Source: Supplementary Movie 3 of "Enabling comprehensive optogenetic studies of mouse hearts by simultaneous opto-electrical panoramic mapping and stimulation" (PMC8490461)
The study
The authors build a cup of 294 optical fibers and 64 electrodes that surrounds the ventricles of an isolated, perfused mouse heart, to record and stimulate optically and electrically.

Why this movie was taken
It tests the system on hearts whose cardiomyocytes express a genetically encoded voltage indicator: ArcLight-Q239 (left half) or ASAP1 (right half). Each heart is paced electrically on the free left ventricular wall (6 Hz left, 7 Hz right), with blebbistatin to suppress motion; one paced beat is shown. Top: one fiber's optical trace (red) and one electrode's electrogram (black); green box, stimulation artifact; pink bar, current time; clock in ms (0 to 162.3). Middle: ventricular surface maps from six angles (A, angle; E, elevation), with small guide hearts (red, left ventricle; blue, right ventricle). Bottom: stereo and Mercator projections. Map colour is optical signal as % of action potential amplitude: blue rest, red peak. Red and blue spheres: stimulation electrodes; green sphere: apparently the fiber site of the trace. Optical frame rates 1 kHz (ArcLight) and 250 Hz (ASAP1). Scale bar 3 mm.

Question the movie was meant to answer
How does the optical voltage signal change over the ventricular surface, in space and time, after an electrical stimulus with each indicator?

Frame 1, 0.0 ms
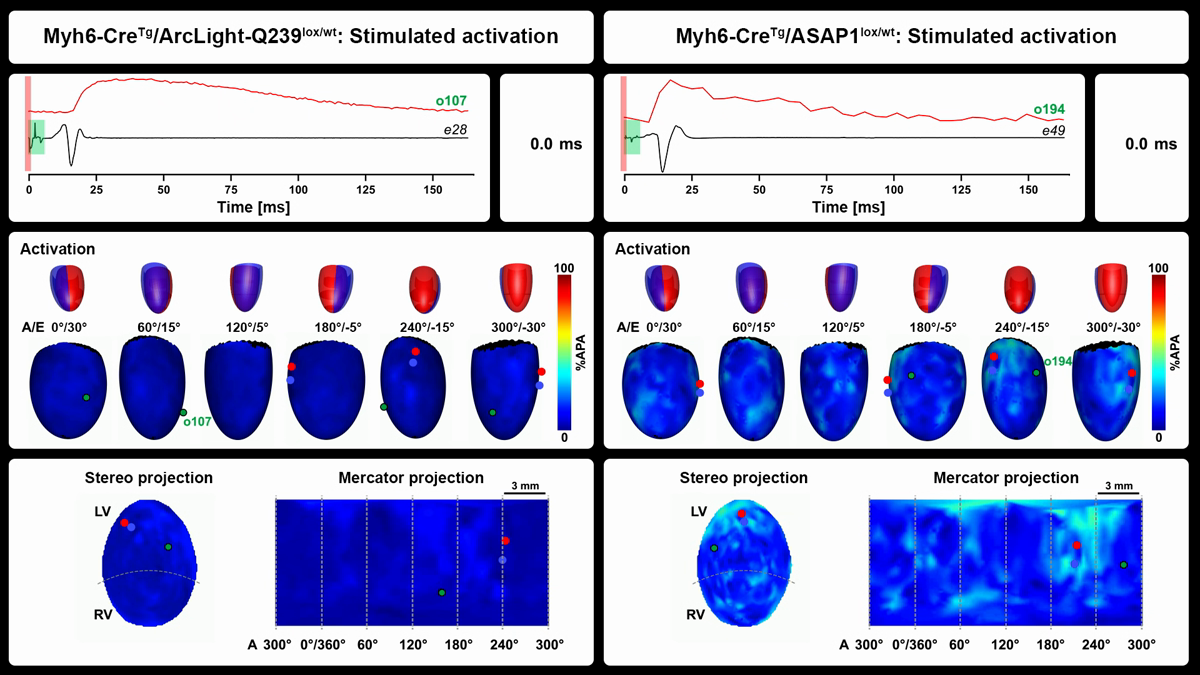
Two isolated, perfused mouse hearts sit at the start of a paced beat, their ventricular cardiomyocytes still essentially at rest. Each cardiomyocyte carries a voltage indicator in its membrane, ArcLight in one heart and ASAP1 in the other. Both proteins are known to dim on depolarization, so the maps presumably invert the signal to show action potentials as rises. Blebbistatin blocks myosin, leaving excitation with little contraction.

Normally the His-Purkinje network excites the ventricles almost synchronously. Here the electrode pair on the left ventricular free wall should depolarize nearby cells first, opening sodium channels, with current passing through gap junctions to recruit neighbours toward the right ventricle. The experiment asks how faithfully each indicator reports that spread and the following repolarization.

The ArcLight heart is almost uniformly near 0% amplitude, with no focus yet at the electrodes. The ASAP1 heart is patchier, with scattered areas around 20–40%, including the left ventricular base. Because these patches form no coherent front, they probably reflect a noisier signal, though incomplete recovery from the previous beat is possible. The plotted traces already show the delay to come: at the two plotted sites the optical upstrokes begin at about 9 ms (ASAP1) and 16 ms (ArcLight), close to the local electrogram deflections.

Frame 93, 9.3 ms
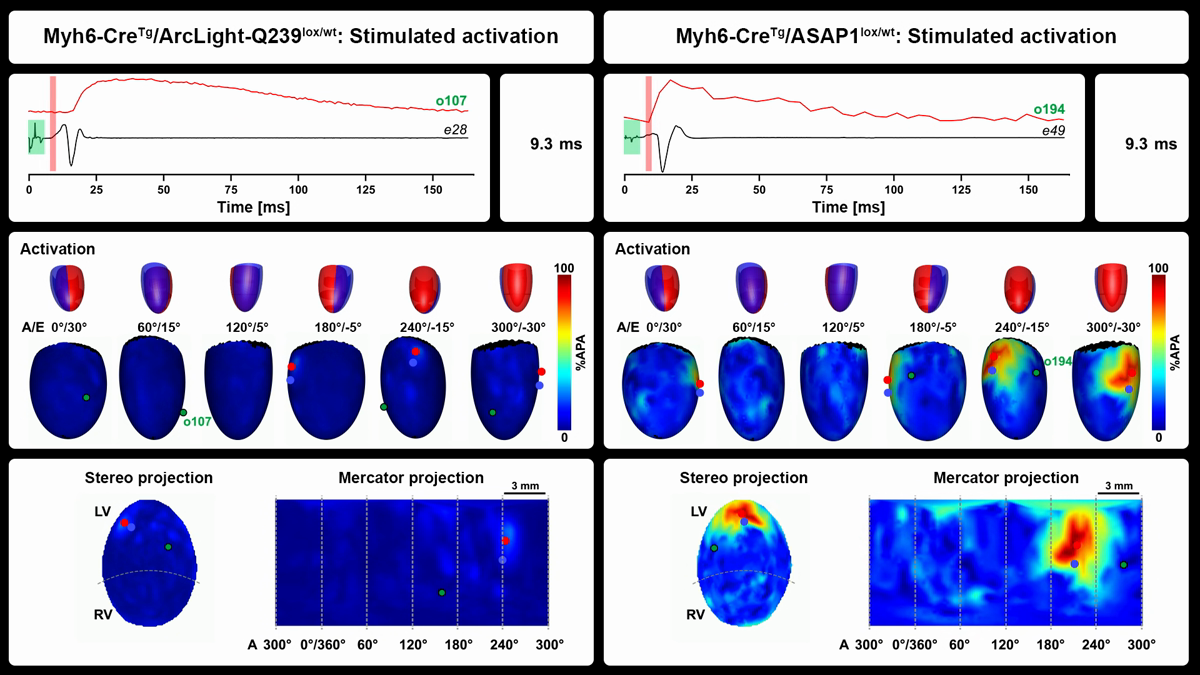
In the ASAP1 heart the stimulus has captured left ventricular muscle, and cardiomyocytes around the electrodes are now firing. A weak rise there by about 5–6 ms grows into a near-peak focus several millimetres long at 9.3 ms, while the right ventricle stays near rest. Sodium current in the captured cells is presumably flowing through gap junctions to recruit neighbours. The focus is elongated from the base toward mid-wall, which could reflect faster conduction along myofibres, but the electrode pair lies along a similar line. Distant patches have not developed into fronts, supporting the noise explanation.

The ArcLight heart shows only a faint rise at its electrodes, just before 9.3 ms. Its plotted electrogram deflects only slightly later than the ASAP1 heart's, so excitation is probably already spreading and ArcLight, known to respond more slowly, is lagging behind it. Later capture could contribute. ASAP1's 4 ms sampling also blurs its exact onset.

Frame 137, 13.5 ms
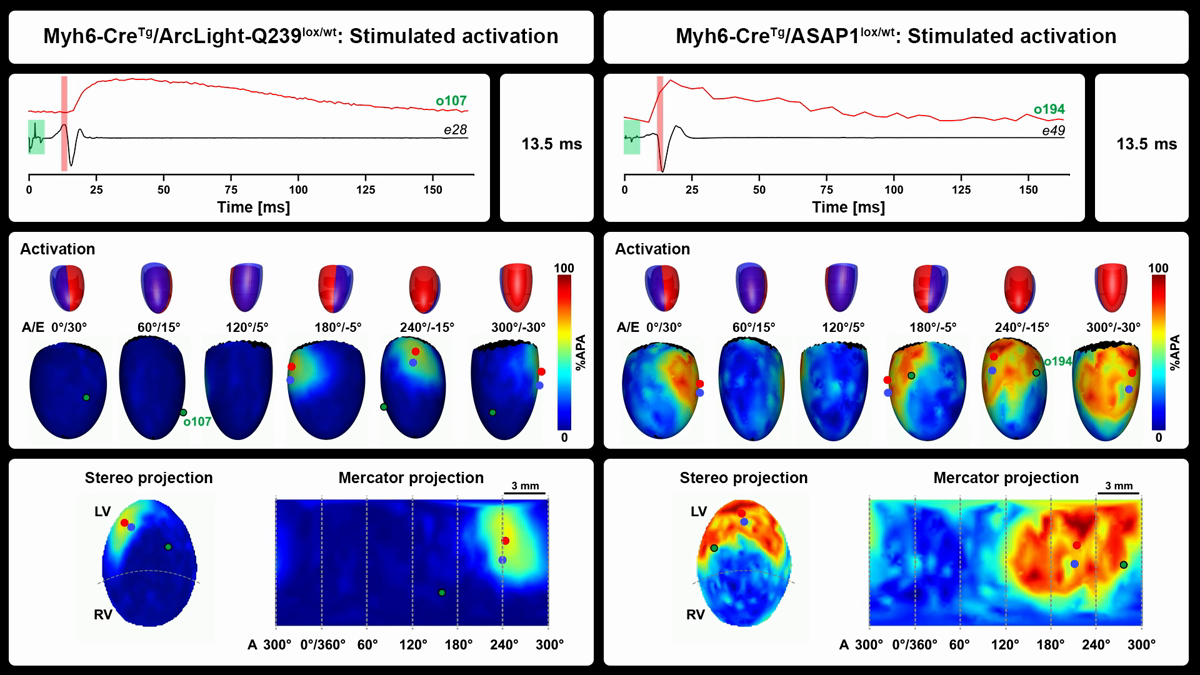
In both hearts excitation is now spreading through left ventricular muscle, probably as sodium current crosses gap junctions to bring neighbouring cardiomyocytes to threshold. In the ASAP1 heart the focus has widened to most of the free wall, near peak, while much of the right ventricle is still near rest. The wave has reached the plotted site, where the optical upstroke is under way as the electrogram plunges, the usual sign of a front passing beneath an electrode. The edge advanced very roughly 3 mm in 4 ms, plausible for mouse ventricle, but the simultaneous brightening of broad areas probably reflects interpolation between 4 ms samples.

The ArcLight heart now clearly shows capture: a faint spot has grown into a patch several millimetres across. Its centre climbs gradually to only about 60%, supporting slow indicator response, although spatial averaging could contribute. The plotted site nearer the apex remains at rest, and its electrogram has yet to make its steep downstroke, so the front is still approaching.

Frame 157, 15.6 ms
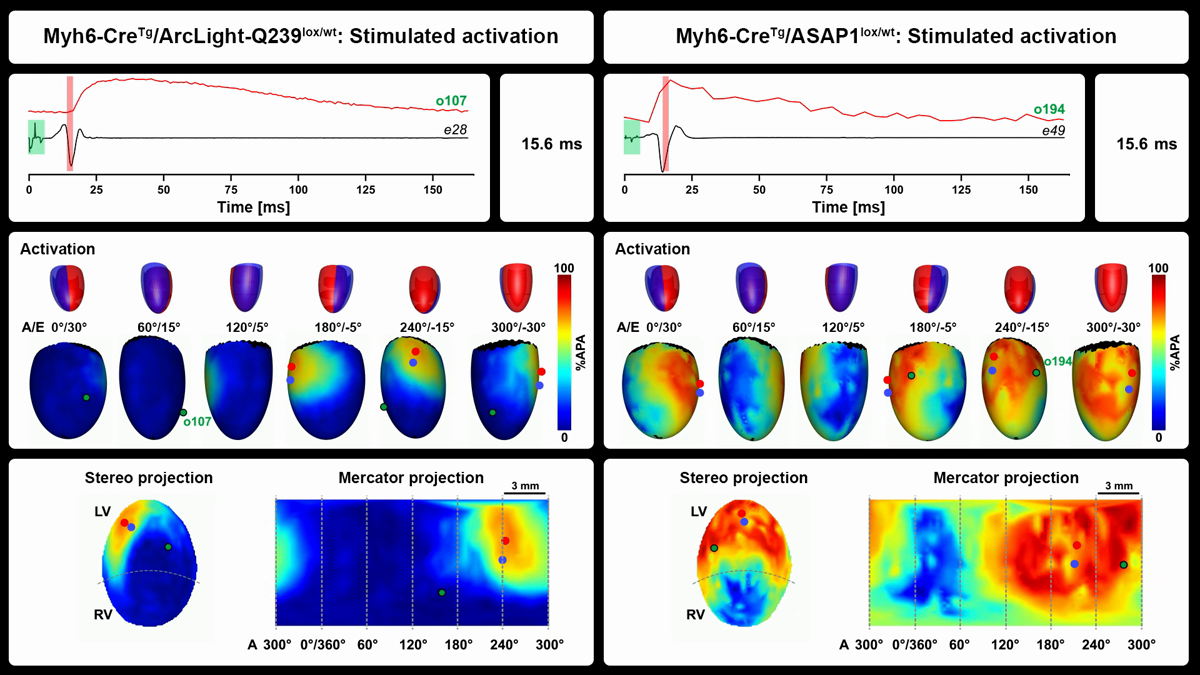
Excitation is now wrapping around the ASAP1 heart from both sides. The left ventricular free wall is near peak, the apex and both flanks of the right ventricle have risen to intermediate levels, and a strip of right ventricle roughly opposite the electrodes remains closest to rest. That is what two wavefronts converging from a single paced site should produce, with cell-to-cell conduction probably setting the delay. The flanks' smooth, broad rise may still be interpolation between 4 ms samples.

In the ArcLight heart the focus has climbed from about 60% to 75% and widened along the left ventricle, while the right ventricle stays near rest. At the plotted site, the electrogram has completed its steep downstroke, so the front has probably just passed. Yet the optical signal there is only starting to leave baseline. This local mismatch strengthens the case for slow ArcLight response, meaning its map probably understates how far excitation has spread, although the electrode and fibre may not sample exactly the same cells.

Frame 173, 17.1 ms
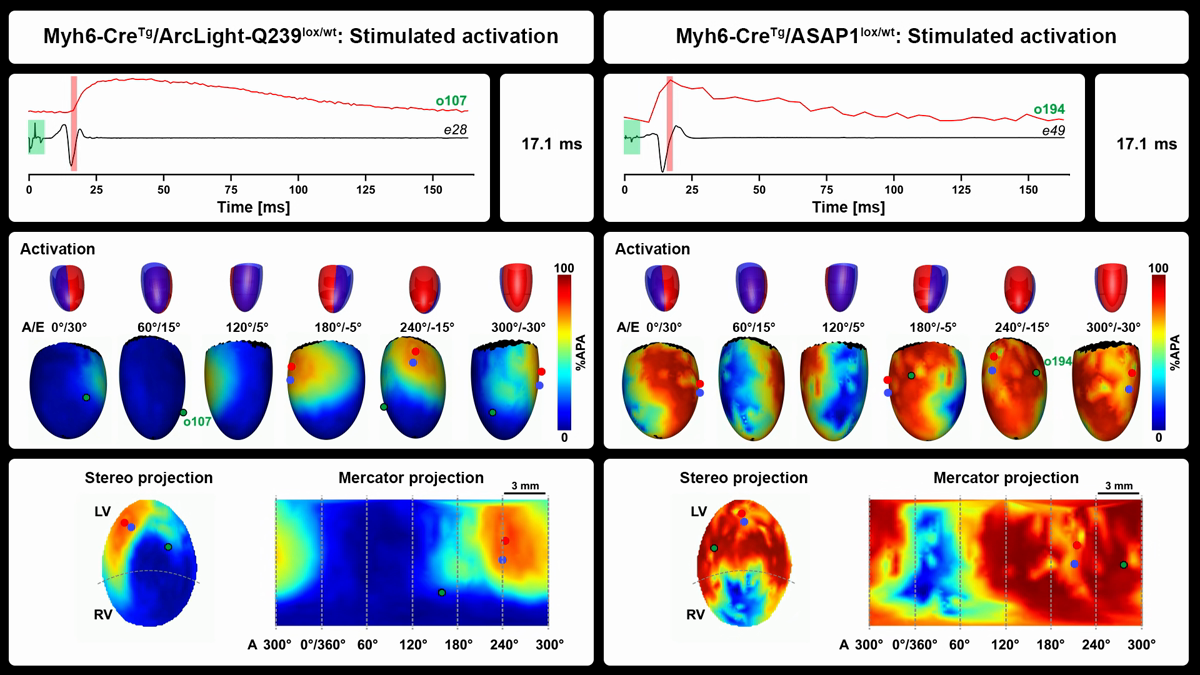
Nearly all the left ventricle of the ASAP1 heart is now depolarized. The apex has climbed from about 60% to near peak, and the right ventricular flanks are filling in. A strip of right ventricle opposite the electrodes stays near rest, and its borders have steepened as the two fronts close on it, so these cells are still waiting for current from their neighbours. Muscle around the electrodes now reads lower than the surrounding ring. The first cells to fire may already be repolarizing, since transient outward potassium current makes mouse action potentials fall quickly, but this patchiness was present earlier and could be noise.

In the ArcLight heart, the signal is spreading around the base and both sides of the left ventricle more readily than toward the apex, possibly following fibre direction. The focus has gained only a few percent. At the plotted site, the electrogram is already recovering while the optical upstroke is just beginning, consistent with indicator lag.

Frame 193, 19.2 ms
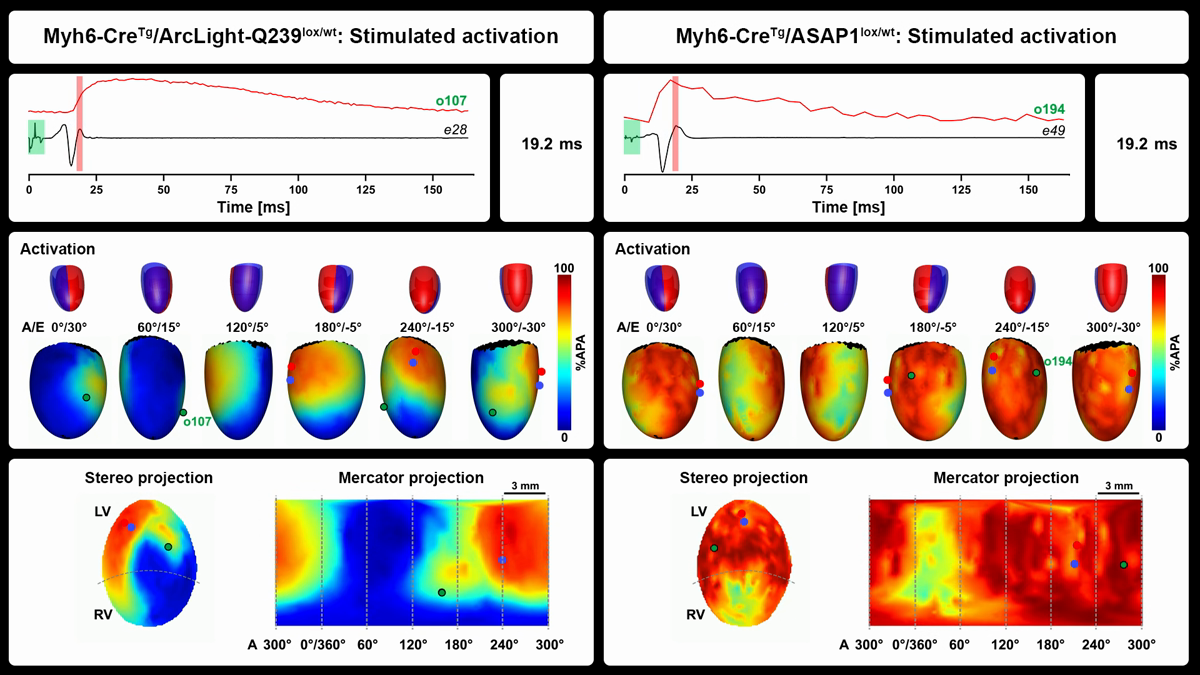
The last resting muscle in the ASAP1 heart is now being excited. The right ventricular strip has risen from roughly 20–25% to 55–60%, almost all at once along its length, and the steep borders have faded. This fits two fronts meeting and extinguishing in each other's refractory muscle, but the even filling is what interpolation between 4 ms samples produces, so these cells simply fire somewhere within one sampling interval and the collision itself isn't resolved. Muscle around the electrodes has edged upward to about 80%, weakening my suggestion that it was already repolarizing.

In the ArcLight heart, the paced region has climbed to about 85%, and signal is advancing onto a right ventricular flank while the apex and far right ventricle stay low. A patch beside the plotted site has risen to about 60–65%, standing only about 5 points above the muscle between it and the paced region. The trace at the site is in mid-upstroke although its electrogram has already completed its downstroke and rebound, again consistent with indicator lag. The patch could mark activation surfacing from deeper muscle or Purkinje fibres, since it rises about as early as muscle nearer the electrodes, but the separation is slight and uneven normalization between fibers could make it.

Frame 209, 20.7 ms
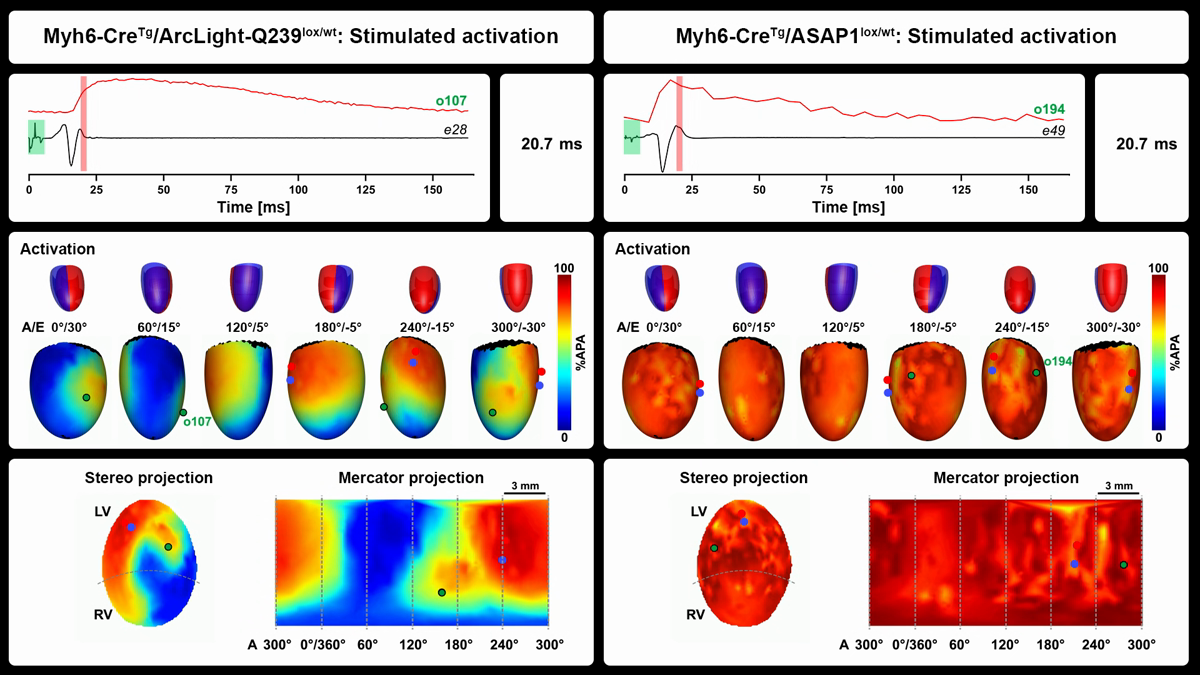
The ASAP1 heart has completed activation: its last right ventricular strip has climbed evenly from about 50–60% to 80–85%, leaving essentially both ventricles depolarized together, roughly 15 ms after the paced focus first appeared. Early-activated muscle may already be turning toward repolarization. Patches at the left ventricular base near the electrodes have slipped to about 60–70%, and the plotted site's trace is just past its peak. Activation order and fast transient outward potassium current would favour recovery starting there, but these dips are small and lie within a patchy, noisy signal.

In the ArcLight heart, signal is still advancing into the right ventricle from both sides, narrowing the near-rest strip, and the apex is beginning to rise. The patch beside the plotted site has grown to about 70% and is merging with the paced region. The electrogram there is nearly flat again while the optical upstroke continues, so part of this late spread is probably slow indicator response rather than slow conduction.

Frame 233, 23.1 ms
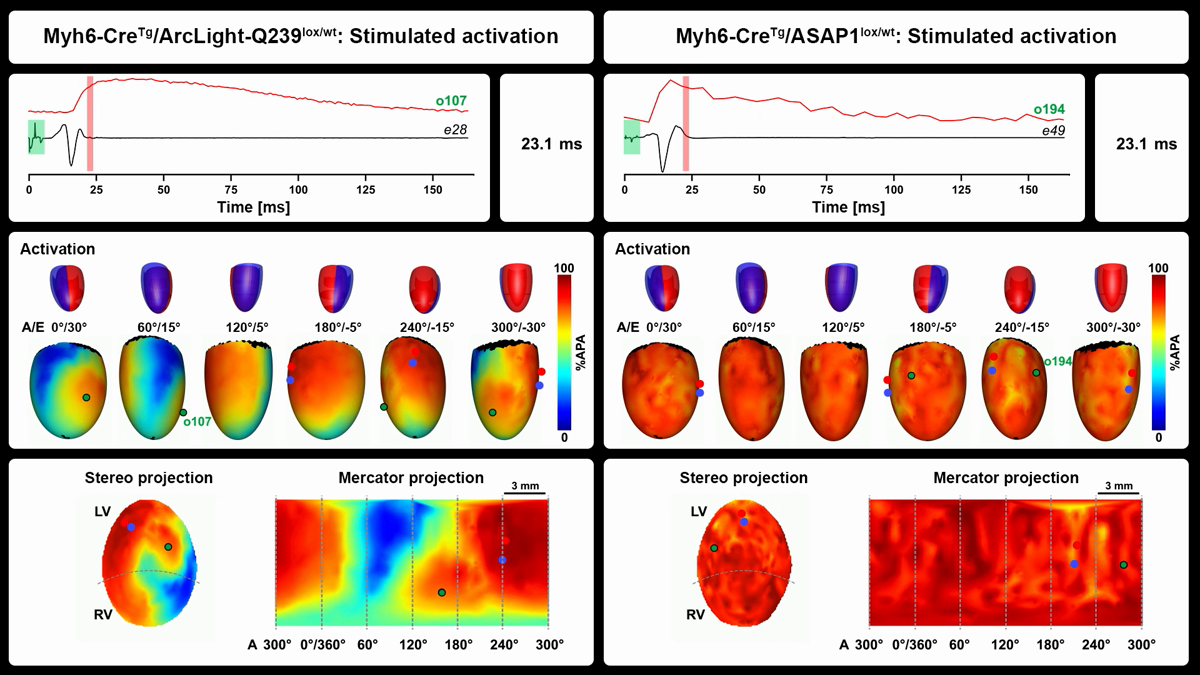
The ASAP1 heart has passed its peak depolarization and is probably beginning to repolarize. Its right ventricle, the last muscle to fire, climbed to near 100% by about 21.5 ms, slightly after I called activation complete, then eased to roughly 92–94%. Left ventricular muscle is a little lower, around 84% in the paced wall, with basal patches near 65–70%. Earlier-activated muscle recovering first would fit, as early repolarization follows activation order in mouse hearts (PMC7953022), with transient outward potassium current known to drive that early fall. However, right ventricular muscle dipping almost at once, with 4 ms sampling and patchy signal, means a repolarization wave isn't resolved.

In the ArcLight heart, signal is still invading the right ventricle from both sides and from the apex, which has risen to about 50%. The near-rest strip now persists mainly in the basal half. The patch at the plotted site has reached about 80% and largely joined the paced region. Its electrogram is flat while the optical signal still climbs, so slow indicator response probably continues to stretch apparent activation.

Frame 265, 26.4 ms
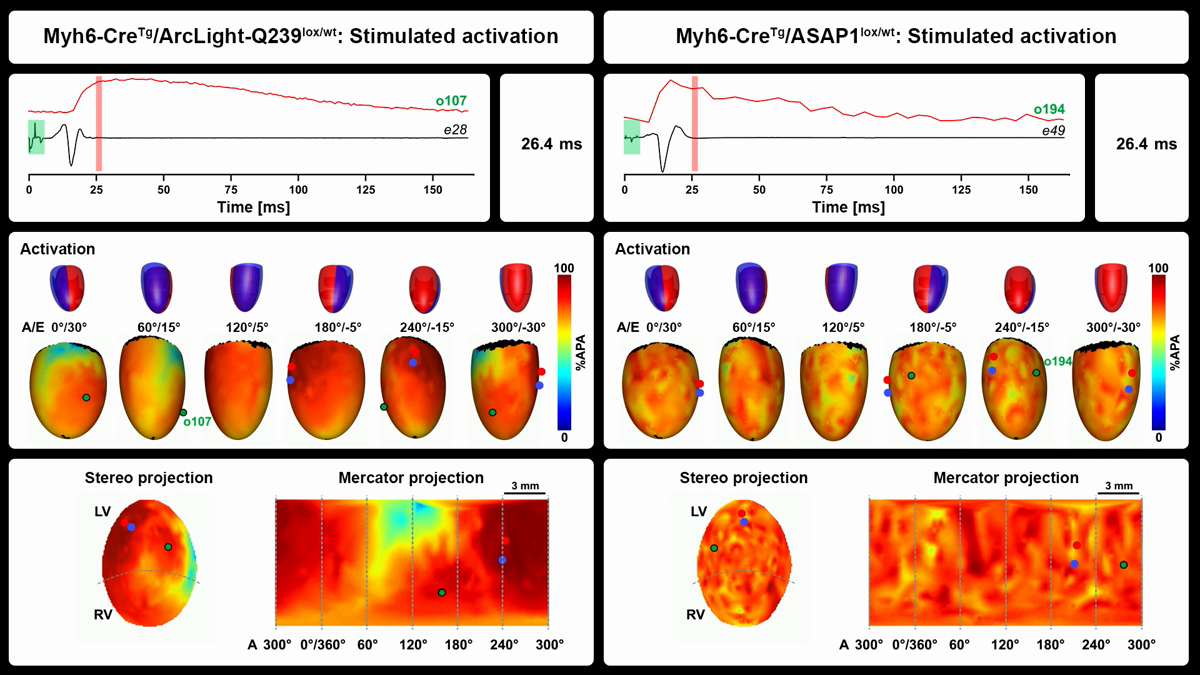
The ArcLight heart is finishing apparent activation as fronts from both right ventricular flanks and the apex close on its last resting muscle. The apex has climbed from about 50% to 75%, and the near-rest strip has filled from its apical end upward. Basal right ventricular muscle is now around 45–70%, and the lowest signal, about 33%, lies in a small basal pocket at the border between the ventricles, just on its left side. Right ventricular base probably fires late because current reaches it by a long muscle path, though indicator lag delays the map; the pocket lies closer to the electrodes, so distance explains it less well. Paced left ventricular muscle is near 100%, and the plotted site is levelling off just below its peak.

The ASAP1 heart has moved into early repolarization, sagging from about 90% to 80% across both ventricles, with patches near 65%. Right ventricular muscle, although excited last, has fallen at least as far as the paced wall, weakening my suggestion that recovery follows activation order. Stronger transient outward current, known in mouse right ventricle, could shorten its action potentials, but noise and 4 ms sampling leave the order uncertain.

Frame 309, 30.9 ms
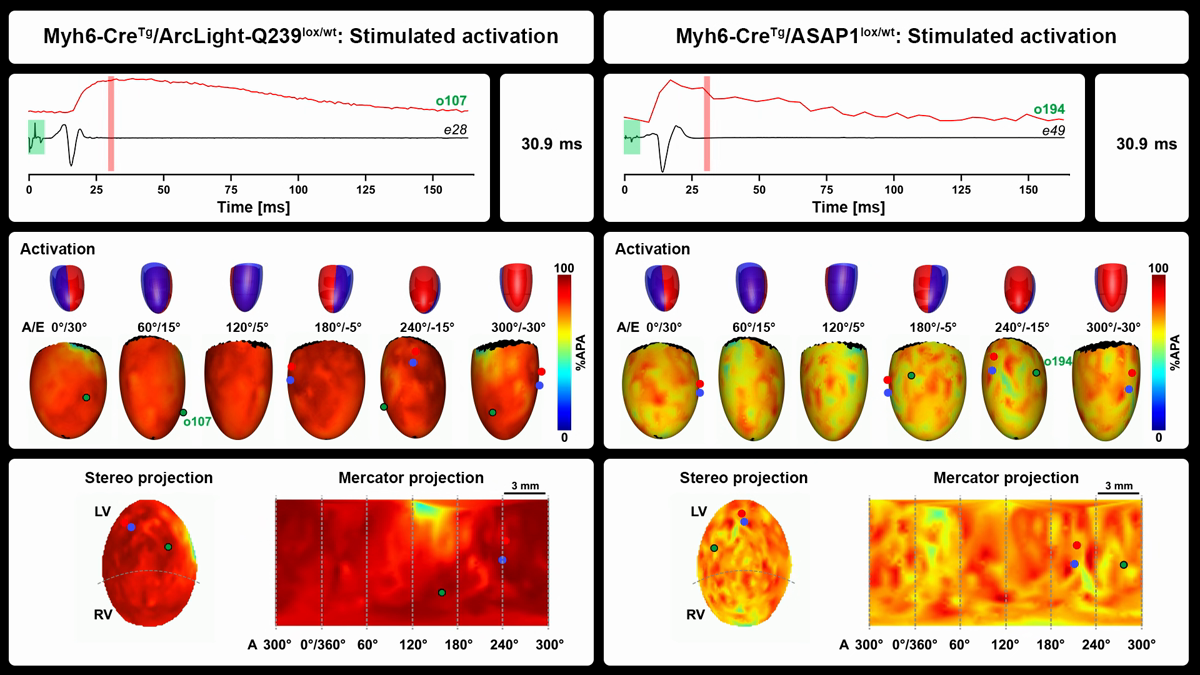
Essentially all of the ArcLight heart's ventricular muscle now reads as depolarized. The remaining low region filled mostly by about 28.5 ms, as the last cells were presumably recruited through gap junctions and the indicator caught up. Only the small basal pocket, at the border between the ventricles and slightly toward the left, stays low, and it has climbed slowly from about 33% to 45%. Its muscle is therefore reporting depolarization late. Being nearer the electrodes than the right ventricular base that has already filled, it more likely has a slow or weak local signal, or interpolation at the edge of fiber coverage, than the latest activation.

The ASAP1 heart is repolarizing further, falling from about 80% to 73% with patches near 55–60%. Both ventricles fall together without a recovery front, as widespread early potassium efflux could produce, although noise and interpolation may hide the order. The ArcLight site is meanwhile still creeping toward its peak, so slow kinetics probably mask early repolarization there; the hearts and pacing rates also differ.

